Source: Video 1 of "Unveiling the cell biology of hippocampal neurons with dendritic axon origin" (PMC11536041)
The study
The authors use dissociated hippocampal neurons from E18 rat embryos to study axon-carrying-dendrite (AcD) neurons, whose axon emerges from a dendrite, and compare them with nonAcD neurons in development, cytoskeleton, cargo trafficking and axon initial segment.

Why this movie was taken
It is the nonAcD example in the developmental comparison. Untreated neurons on a glass-bottom dish with grid coordinates were filmed in a single transmitted-light phase contrast channel (40x objective), with no fluorescent marker in the movie. Cell type was assigned afterwards by fixing and staining for MAP2 (cell body and dendrites) and ankyrin-G (axon initial segment). The white arrowhead is the authors' mark for the axon. Images were taken every 3 h; recording began 6 h after plating, and the printed clock runs from 9 to 123 hours (probably time after plating, but this is not stated for the clock). 39 frames, played at 15 frames/s. Scale bar 50 µm.

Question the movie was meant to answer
How do the processes of a nonAcD neuron form and change over the first five days in culture?

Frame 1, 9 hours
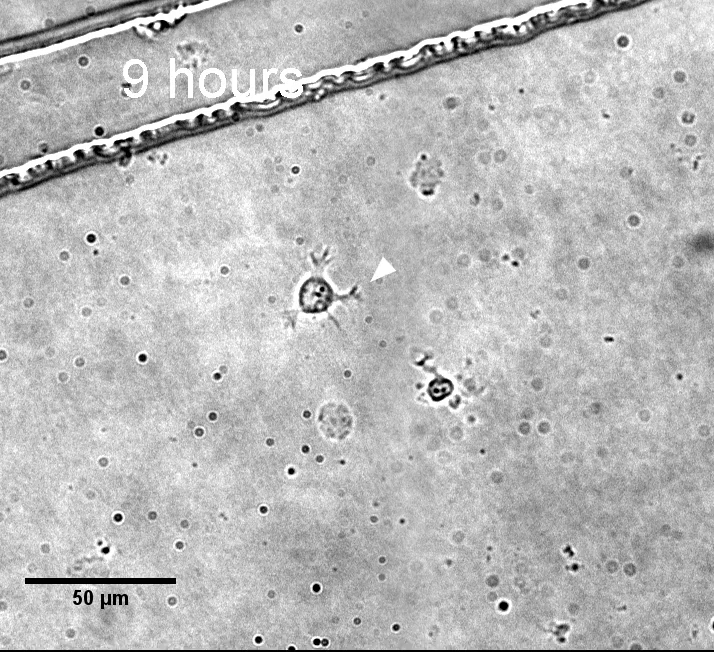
The cell under the arrowhead is an embryonic hippocampal neuron rebuilding its shape after dissociation stripped away its original processes. In such cultures, neurons are known to sprout several similar neurites, each led by an actin-rich growth cone and supported by microtubules. One neurite then outgrows the rest and becomes the axon, while the others mature more slowly into dendrites. In a nonAcD neuron the axon arises directly from the cell body; in an AcD neuron it shares a stem with a dendrite. The movie asks how the processes of a nonAcD cell reach that arrangement, with identity assigned later from MAP2 and ankyrin-G.

At 9 hours the neuron is attached and at an early multipolar stage, before visible polarization. Its soma, roughly 12 µm across, carries about four short neurites, none much longer than the soma is wide. The upper one and the marked one end in splayed, branched tips, probably exploratory growth cones. The marked neurite leaves the soma directly but has no clear length advantage, so its axonal identity comes from the authors' mark, not yet from its form. The smaller neighbour is compact and surrounded by fragments, yet it already extends a process of roughly 10 µm with a splayed tip toward the marked cell, so it is regrowing too and the two cells may soon meet.

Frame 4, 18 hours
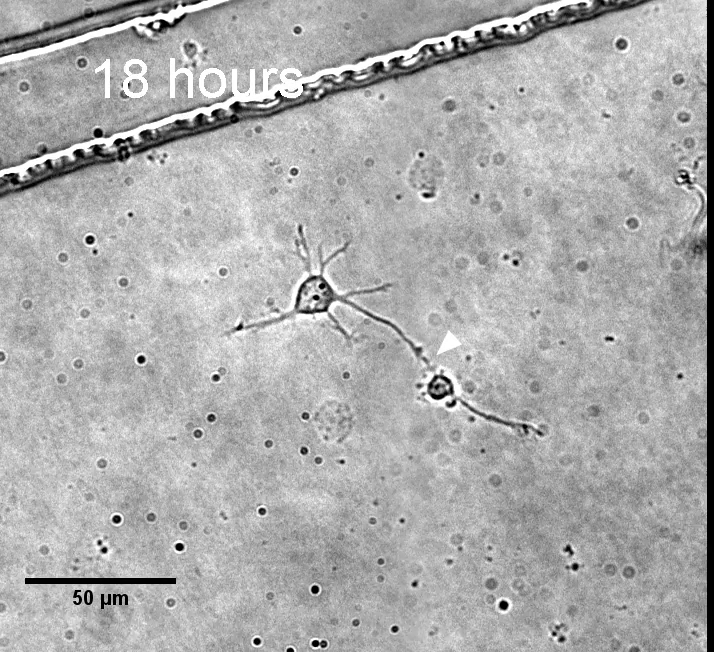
The neuron breaks symmetry in this interval: one neurite takes the lead while the others extend modestly. By 12 hours the marked neurite has forked close to the soma. One arm then runs from about 15 to over 30 µm by 15 hours, and slows near the neighbour's soma, while its sister arm stays short. The opposite neurite reaches only about 24 µm by 18 hours. Such a lead is typical of axon specification, where microtubule stabilization and cargo delivery probably favour one growth cone, though no molecule is visible here. The fork's shared base is very short, so the process effectively leaves the soma, consistent with a nonAcD cell.

The neighbour grows actively as well: its process facing the marked cell lengthens to about 20 µm by 12 hours. By 15 hours that neurite has thinned or withdrawn, and a process extends from its opposite side. The change may follow contact, but the meeting itself was not captured, and where the two cells' processes overlap, the marked tip's end is uncertain.

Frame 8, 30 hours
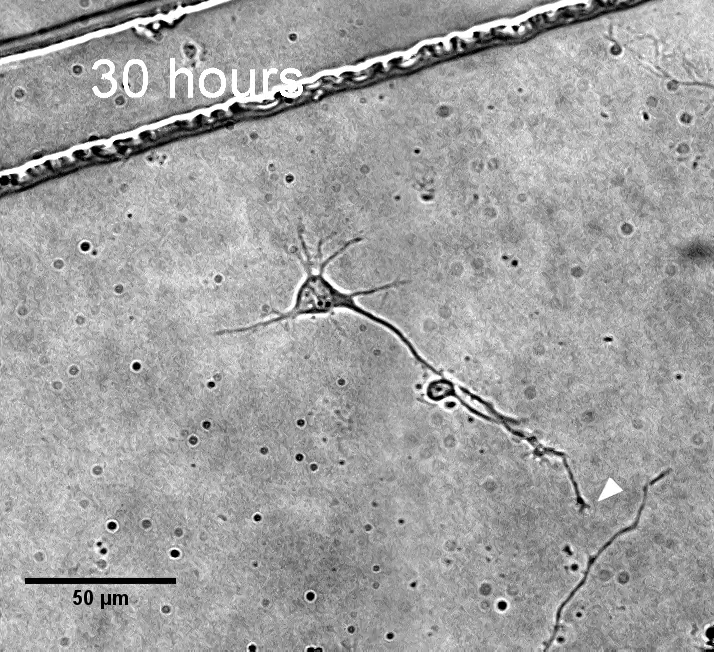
The marked neuron now commits to one axon, which grows from about 40 to roughly 105 µm while the other neurites change little. Growth is uneven: the axon gains nearly 30 µm in each of the first two 3-hour steps, almost stalls by 27 hours, then turns sharply and advances again by 30 hours. Such pauses and turns are typical of growth cones, which probably rebuild their actin and let microtubules invade along a new heading.

The axon passes the neighbour's soma and grows alongside its process, perhaps using it as an adhesive track. Because the two overlap, attributing the distal tip to the marked cell relies on the authors' arrowhead.

The axon's base thickens into a cone that also carries the short sister arm, so how this origin settles matters for the nonAcD label. One short neurite below the soma thins until it is barely detectable by 30 hours. Another cell's process entered rapidly between 24 and 27 hours, without visible contact with the marked tip.

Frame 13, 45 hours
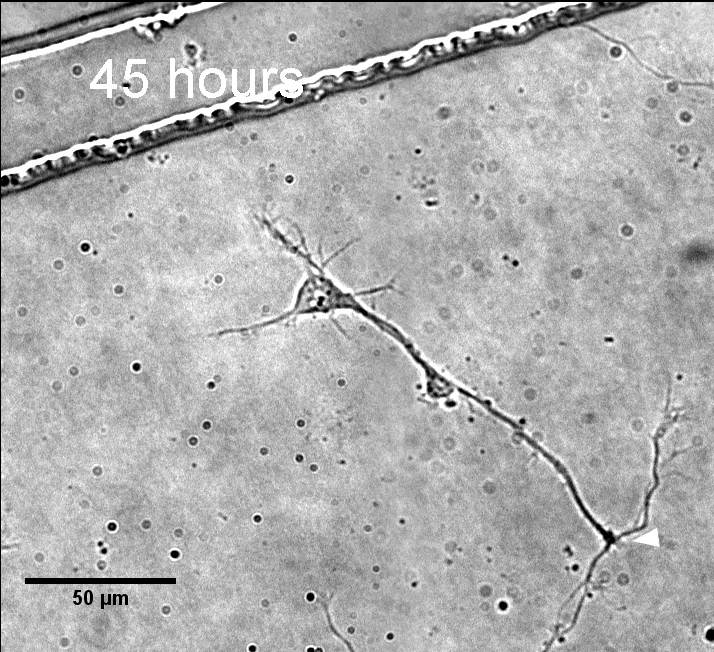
The marked axon slows sharply: after growing about 65 µm by 30 hours, it adds only about 14 µm over the next 15. Meanwhile the foreign process advances and branches by about 30 µm, so a local cause seems likelier than poor culture conditions. The axon's sharp bend straightens by 33 hours, suggesting tension in the shaft. Its small growth cone then creeps forward and meets the foreign process by 42 hours. By 45 hours the foreign process kinks into a dense junction there, probably through adhesion and pulling. Any axon growth hidden along it could not be resolved, and nothing here shows a synapse.

The neighbour probably sends a new process back along the axon. Between the two somata two parallel strands appear by 33 hours, the shaft then thickens, and the neighbour's soma tapers into it. Beyond the neighbour, separate strands draw into one bundle, as adhesive axon shafts are known to zipper together [PMC5478281], so the shaft may contain both cells' processes.

A process bearing a growth cone emerges above the marked soma by 39 hours and reaches about 28 µm by 45. It lies roughly in line with the axon, so it may be either a marked-cell neurite or the neighbour's process passing beyond the soma. The short lower neurite is clear again.

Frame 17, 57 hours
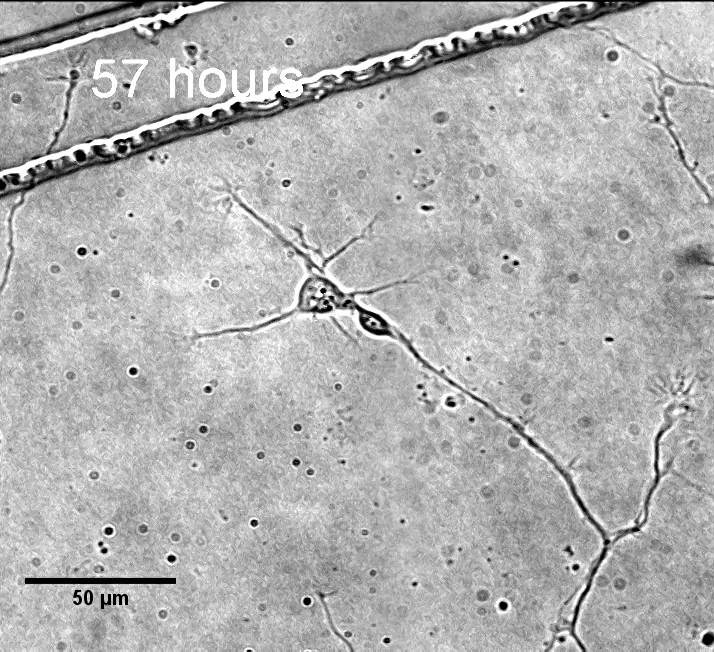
The marked axon ends its pause by growing along the foreign process: the authors' arrowhead jumps about 30 µm past the junction by 48 hours, then disappears, probably because the tip has left the field. The shared strand thickens afterwards, as expected if the axon fasciculates with it, though phase contrast cannot separate the two. By 51 hours a new branch diverges from it at the field's edge, parent unknown. The junction was therefore a turn onto a new track rather than an end point.

The neighbour's soma, long stationary, moves about 25 µm toward the marked cell between 48 and 51 hours, then slows and parks at the axon's base by 54 hours. It becomes compact and spindle-shaped, leaving fragments behind. This resembles somal translocation, which in other migrating neurons follows leading-process extension and is driven by actomyosin contraction [PMC11790904], but release of adhesion under tension could look similar. The soma now crowds the axon's origin.

The left and right minor neurites lengthen by about 6–10 µm, so the axon's lead does not prevent their growth. The upper-left process gains about 17 µm, to roughly 45 µm. A line along the marked soma's flank seems to join it to the neighbour's side, so it may be the neighbour's leading process rather than a future dendrite.

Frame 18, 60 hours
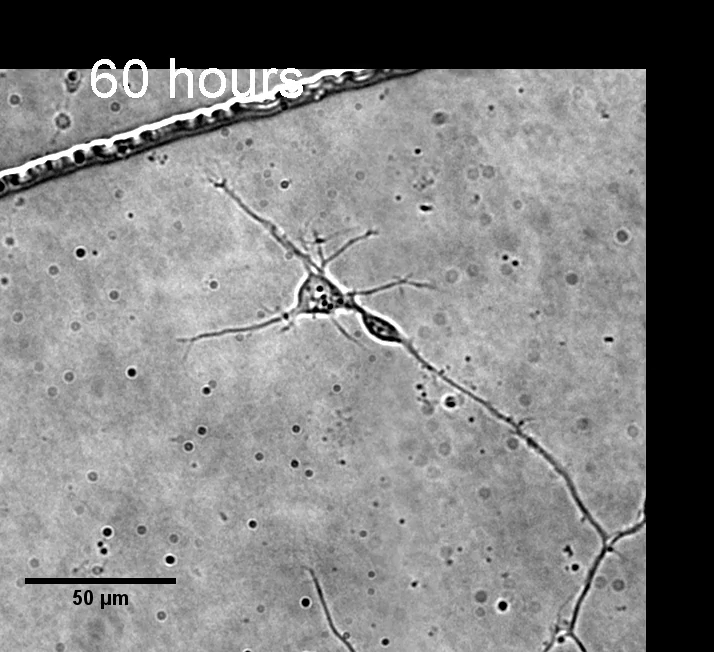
The marked neuron keeps extending its minor neurites, its likely future dendrites, while its established axon path holds steady. Its left-hand and right-hand minor neurites each extend by about 4–6 µm, and a short side protrusion appears near the left neurite's base. The upper-left process, whose parent cell is uncertain, gains slightly less. These modest gains probably reflect local actin-driven exploration with gradual microtubule support, and they continue the growth seen earlier.

The neighbour's soma lengthens along the axon and shifts about 5 µm away from the marked soma, exposing more of the axon's base. It is therefore still mobile or under tension rather than firmly parked.

The junction keeps its position, consistent with stable adhesion. One foreign process below advances about 10 µm, while another, left of the marked cell, disappears, by retraction or detachment. Outgrowth and loss thus occur side by side in this culture. The processes missing on the right lie outside the realigned image, so their absence is not retraction.

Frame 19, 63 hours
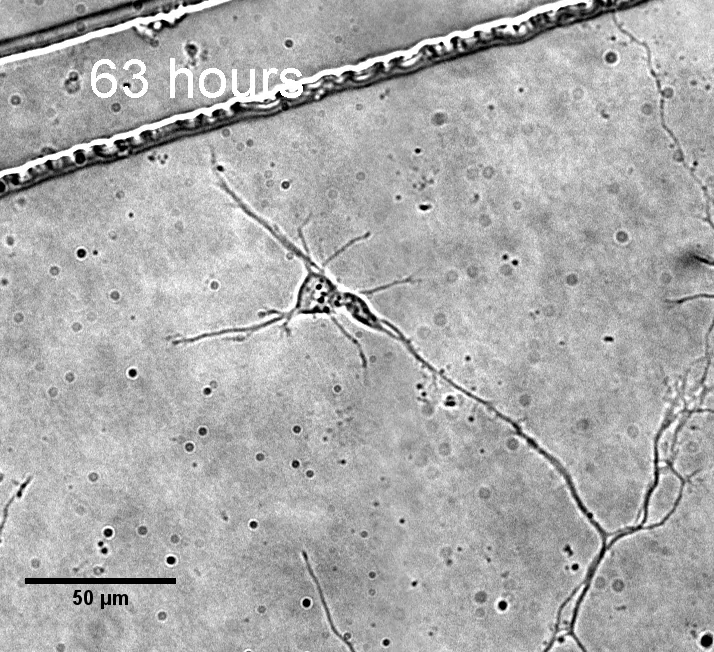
The neighbour's soma is migrating again: it moves roughly 9 µm back along the axon and now presses against the marked soma. This reverses its small retreat at 60 hours, so it probably shuttles along the axon by nuclear translocation, or is drawn by tension, rather than being anchored. Behind it, two fine strands separate before rejoining, presumably the marked axon and the neighbour's own process. That supports a shared bundle, but the crowding again hides the axon's origin.

The marked cell's minor neurites remain individually dynamic. The lower one extends about 6 µm and the left one about 3 µm, while the right-hand tip withdraws about 5 µm. Such mixed behaviour suggests local growth-cone control more than cell-wide growth.

The junction holds, and a side strand becomes more distinct below it, through unzipping or new growth. A foreign process enters at the left edge, and the lower one advances about 5 µm. The branched processes on the right were cropped out at 60 hours, but compared with 57 hours they have gained a looping side branch and extended, so they grew at some point in those six hours.

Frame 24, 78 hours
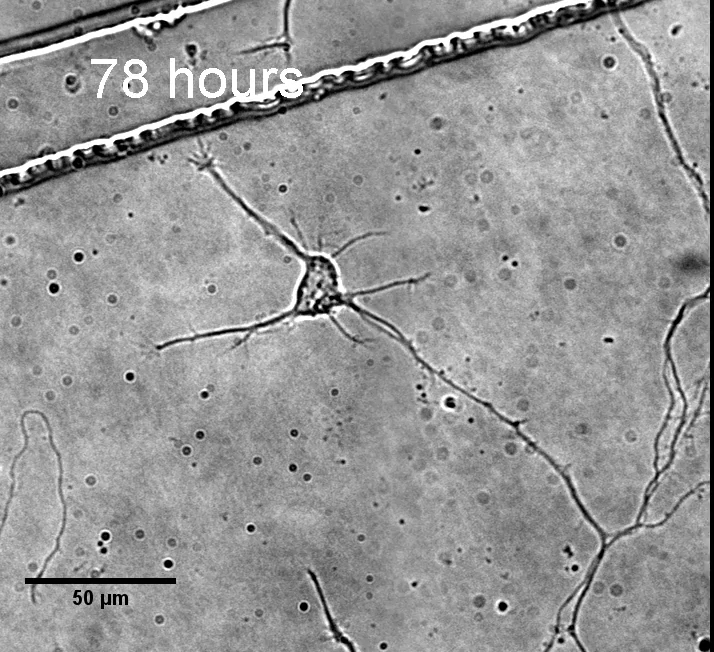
The neighbour's soma keeps shuttling along the axon, then closes onto the marked soma. It backs away until the two centres are about 24 µm apart by 72 hours, then moves roughly 16 µm back by 75 hours, bulging from the axon side. By 78 hours that bulge is gone, and the marked outline has lengthened from about 13 to 20 µm, with a rounded cap where the upper-left process begins. The neighbour has probably slid over or under the marked soma; phase contrast cannot show fusion or loss. Nuclear translocation or tension remains possible. Its departure exposes paired strands at the axon's base, rejoining a short way out, and the right-hand neurite leaves from the same corner of the soma, consistent with a nonAcD origin.

The upper-left process thickens and carries a splayed growth cone with little net elongation. At 66–72 hours a narrow band along the marked soma's flank appears to connect it with the neighbour, so it is probably at least partly the neighbour's leading process. The left neurite gains about 5 µm and the lower one shortens and reorients. The axon's path and junction hold. At the left edge, a foreign process makes a U-turn and grows about 60 µm after 75 hours, so conditions still support fast, axon-like growth.

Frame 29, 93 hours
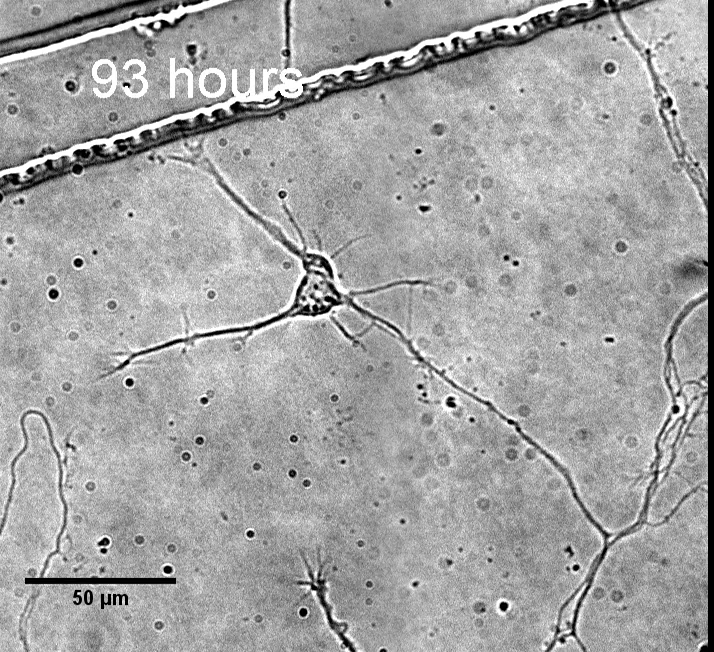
The marked neuron now puts its growth mainly into one minor neurite while its axon's path and junction hold. The left neurite lengthens from about 47 to 68 µm in steps, pausing or slipping back slightly between advances, and carries side filopodia and a splayed tip by 93 hours. This suggests actin-driven exploration consolidated by microtubules. Its form suits a future dendrite, though only MAP2 could confirm that. The upper-left process, probably partly the neighbour's, stalls at the raised grid line and its growth cone spreads along it, probably because the ridge redirects it. The right neurite gains little.

The neighbour's soma probably persists as a separate cell that shifts back and forth across the marked one: a bulge returns on the axon side at 81–84 hours, and a capped lobe then sits at the upper-left process's base from 87. Reshaping of the marked soma is possible but would not easily explain a bulge that changes sides.

The lower foreign process advances, bends sideways by 90 hours, then withdraws to a splayed growth cone.

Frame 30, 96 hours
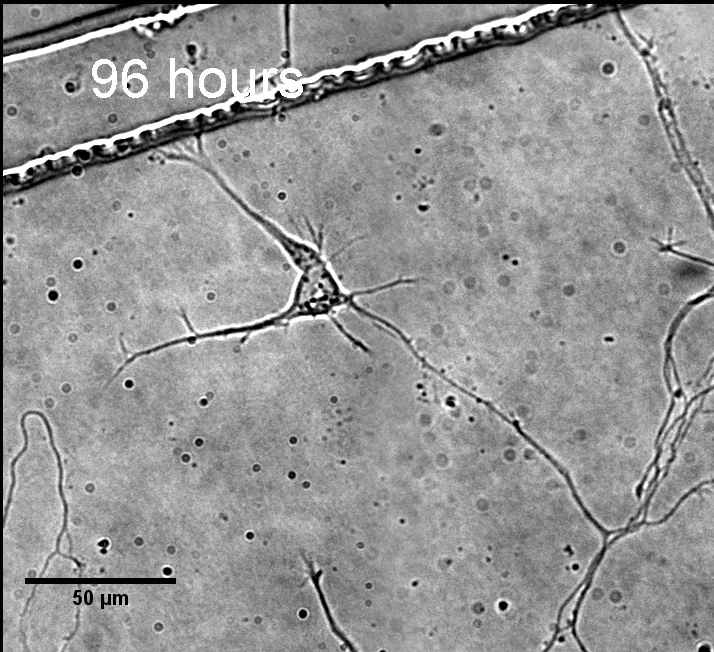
The marked neuron's outer form holds while the lobe at the upper-left process's base stretches outward. The rounded cap becomes a granular wedge tapering roughly 10 µm further along that process, with a notch between it and the marked soma. This fits the neighbour's soma slipping past the marked one, probably by nuclear translocation along its leading process, although swelling of a dendrite base of the marked cell would look similar.

The minor neurites consolidate rather than advance. The left one's splayed tip is reduced to two thin prongs and slips back slightly, keeping its side protrusions, and the right one withdraws about 5 µm, continuing its back-and-forth. The upper-left growth cone stays against the ridge, and the axon's path and junction hold, probably reflecting stable adhesion.

Foreign processes remain active: a growth cone with spread filopodia advances about 14 µm in from the right, whereas the lower one narrows with little tip movement. The U-turned process on the left shows a separate strand, either through branching or unzipping of a bundle.

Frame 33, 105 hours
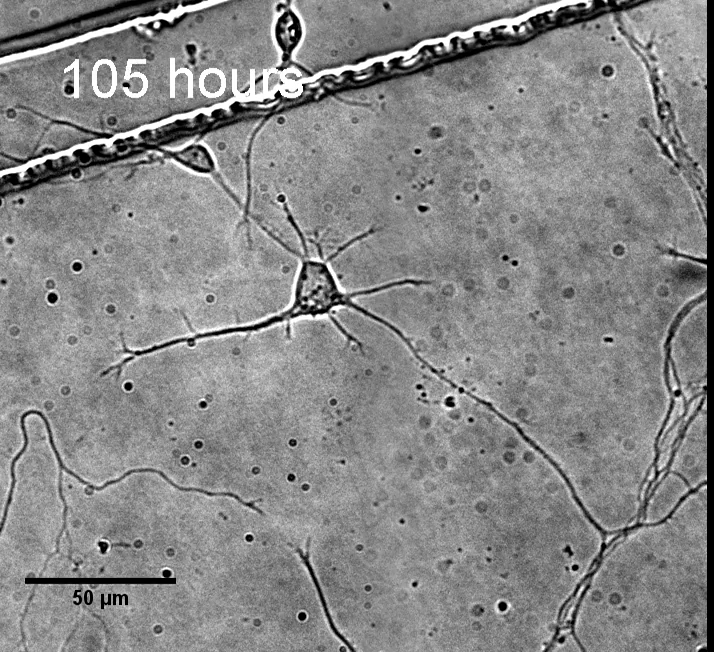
The neighbour's soma completes its migration past the marked neuron, which settles what the lobe was. By 99 hours the wedge is a spindle-shaped body marked off from the marked soma, and by 102 hours a soma sits about 36 µm further along the upper-left process, near the ridge, where it stays. This burst then arrest suggests nuclear translocation behind a leading process, driven by microtubule and actomyosin forces. The upper-left process was therefore probably largely the neighbour's leading process; the thin strand left may be its trailing process, with or without a marked-cell neurite.

The marked soma regains its angular outline, and two fine upper protrusions lengthen into neurites of roughly 17–22 µm. The left neurite holds its length but forks, and the axon's path persists.

The U-turned foreign process sends out a side branch that grows rapidly, probably an axon collateral. Another spindle-shaped soma arrives beyond the ridge, and a process, probably its own, reaches the remaining strand.

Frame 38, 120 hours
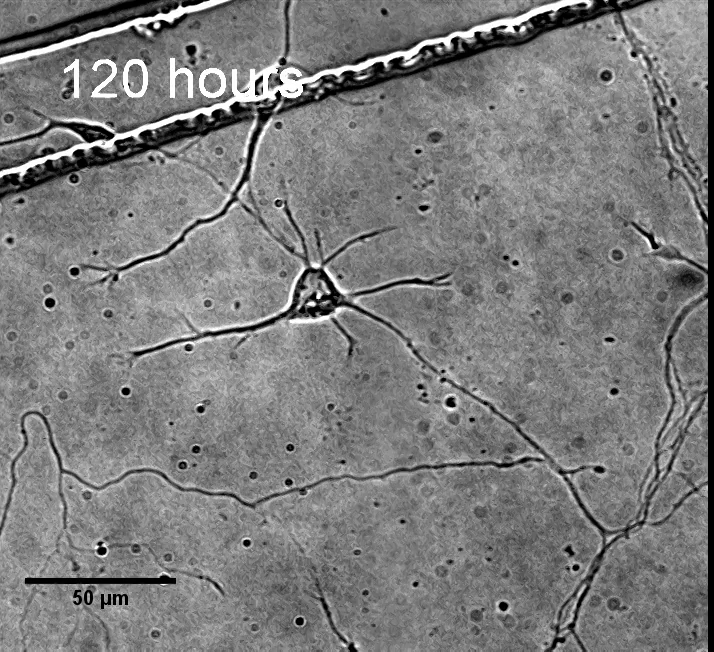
The marked neuron mostly consolidates while other cells wire up around it. Its left neurite slips back slightly, the right one gains about 6 µm and forks, and its axon still leaves the soma directly along the same path.

The foreign side branch behaves as an axon collateral should. It meets the lower process by 108 hours, departs by 114 on a new heading and covers about 100 µm in roughly six hours, reaching the marked axon by 117. By 120 hours a short, bulb-tipped process lies on the axon's far side, probably the branch's growth cone after crossing, though a new collateral of the marked axon is possible. Contact alone does not show a synapse. The lower process thins and withdraws after its encounter. A finer second branch of the U-turned process probes toward the left neurite by 111 hours and is no longer visible by 114, so not every branch is kept.

The neighbour's soma moves again after 114 hours, crossing the ridge and travelling about 37 µm, consistent with saltatory nuclear translocation. The second spindle-shaped cell advances to the ridge. Its presumed leading process first follows the strand toward the marked soma, then turns away, thickens and grows about 50 µm leftward, suggesting contact-guided redirection.

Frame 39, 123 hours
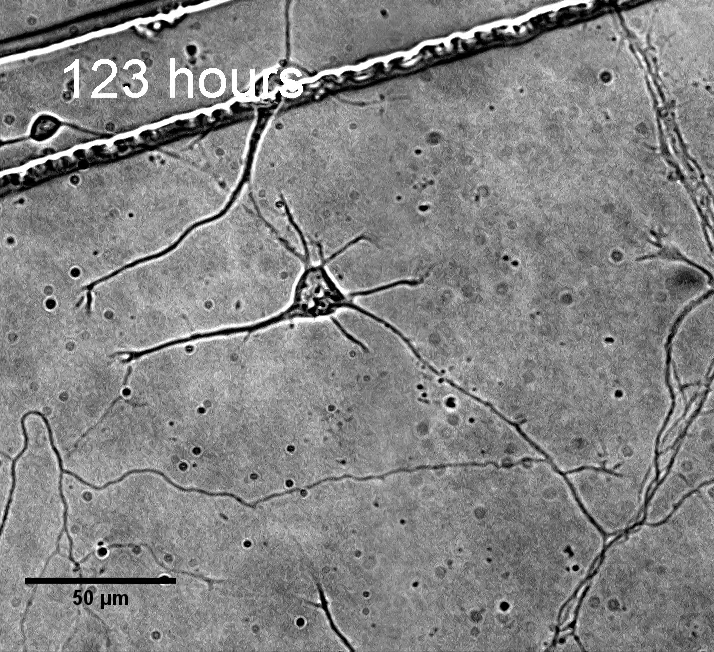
The marked neuron ends the movie polarized but still remodelling its minor neurites. The right and upper-right ones each withdraw about 9 µm, while the lower one straightens and the left one, about 60 µm long, gains only 3–4 µm. This mixed behaviour again favours local growth-cone control. The axon still leaves the soma directly along a stable path, and a short spur now marks its shaft, possibly an early filopodium or collateral.

A fine, forked strand of about 35 µm now spans the gap between the U-turned foreign process and the left neurite's tip region. It follows the line of the branch that probed there and vanished by 114 hours, so it is probably a collateral regrowing from the foreign process, although this step's growth was not captured and contact alone is not a synapse. The bulb-tipped process beyond the marked axon advances about 7 µm and splays, supporting its identity as a growth cone, without settling its parent cell.

The neighbour's soma rounds up and travels about 13 µm farther away, while the strand behind it fades, probably as its trailing process thins. The lower foreign process keeps retracting.

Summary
A dissociated hippocampal neuron rebuilds polarity by sprouting similar neurites and then committing one to become the axon. In other work, this involves local actin dynamics, microtubule stabilization and selective transport, none of which is visible here. At 9 hours the marked cell has about four short neurites. By 15 hours the marked neurite leads, and by 30 hours it reaches roughly 105 µm. It slows until 45 hours, meeting a foreign process by 42, then apparently follows that process out of view after 48. The minor neurites advance and withdraw individually. The left one reaches nearly 30 µm by 21 hours, pauses until about 48, then grows in steps to about 68 µm by 93 hours and ends near 60.

The neighbouring cell probably sends a process back along the axon from 33 hours, and its soma follows from 48. It shuttles, passes the marked soma and crosses the ridge by 120. The axon's proximal path persists, while a probable foreign collateral reaches it by 117 hours. No synapse is demonstrated.

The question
The movie answers partly. In this nonAcD neuron, one neurite leaving the soma almost directly becomes dominant early (9–30 hours), while probable dendrites grow more slowly and keep remodelling (to 123). An early fork near the axon's base (12–30 hours) had only a very short shared stem; its sister arm persists as the right-hand minor neurite. In the paper's AcD example (Video 2), by contrast, the axon branches from a precursor neurite visibly away from the soma. The frames at 96 and 123 hours show the axon leaving the soma directly, though the neighbour obscured its origin at 63 and crowded it until 84. The distal tip overlaps other processes and leaves view, and the upper-left process was probably largely the neighbour's. One cell, 3-hour sampling and no visible MAP2 or ankyrin-G limit identity and generality.

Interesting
The neighbour's soma travels along the axon, back and forth across the marked soma, and away (48–123 hours), apparently behind a process that emerged beyond the marked cell by 39 hours. It could be a migrating young neuron or a glial progenitor; movement is certain, identity and motor mechanism are not. Nuclear labelling, doublecortin, GAD67 and Olig2 staining, and myosin II or dynein inhibition would test this.

The marked axon stalls, then appears to adopt the foreign process as a track (30–48 hours). Nearer the soma, the shaft is about 2.5 µm thick at 45 hours but about 1.2–1.6 µm after 78, once the neighbour has passed, which suggests it also contained that cell's process. My confidence is moderate; sparse two-colour labelling and blocking L1 or NCAM would test adhesion-based fasciculation.

A foreign side branch redirects after meeting another process, grows about 100 µm in six hours, and reaches the marked axon by 117 hours. A finer branch nearby vanishes by 114 hours and a strand on the same line is present at 123. The bulb-tipped process beyond the marked axon is probably the first branch's crossing growth cone. The contact is clear, the parentage less so; sparse labelling, faster imaging and synaptic markers would distinguish crossing, a new collateral and synapse formation.

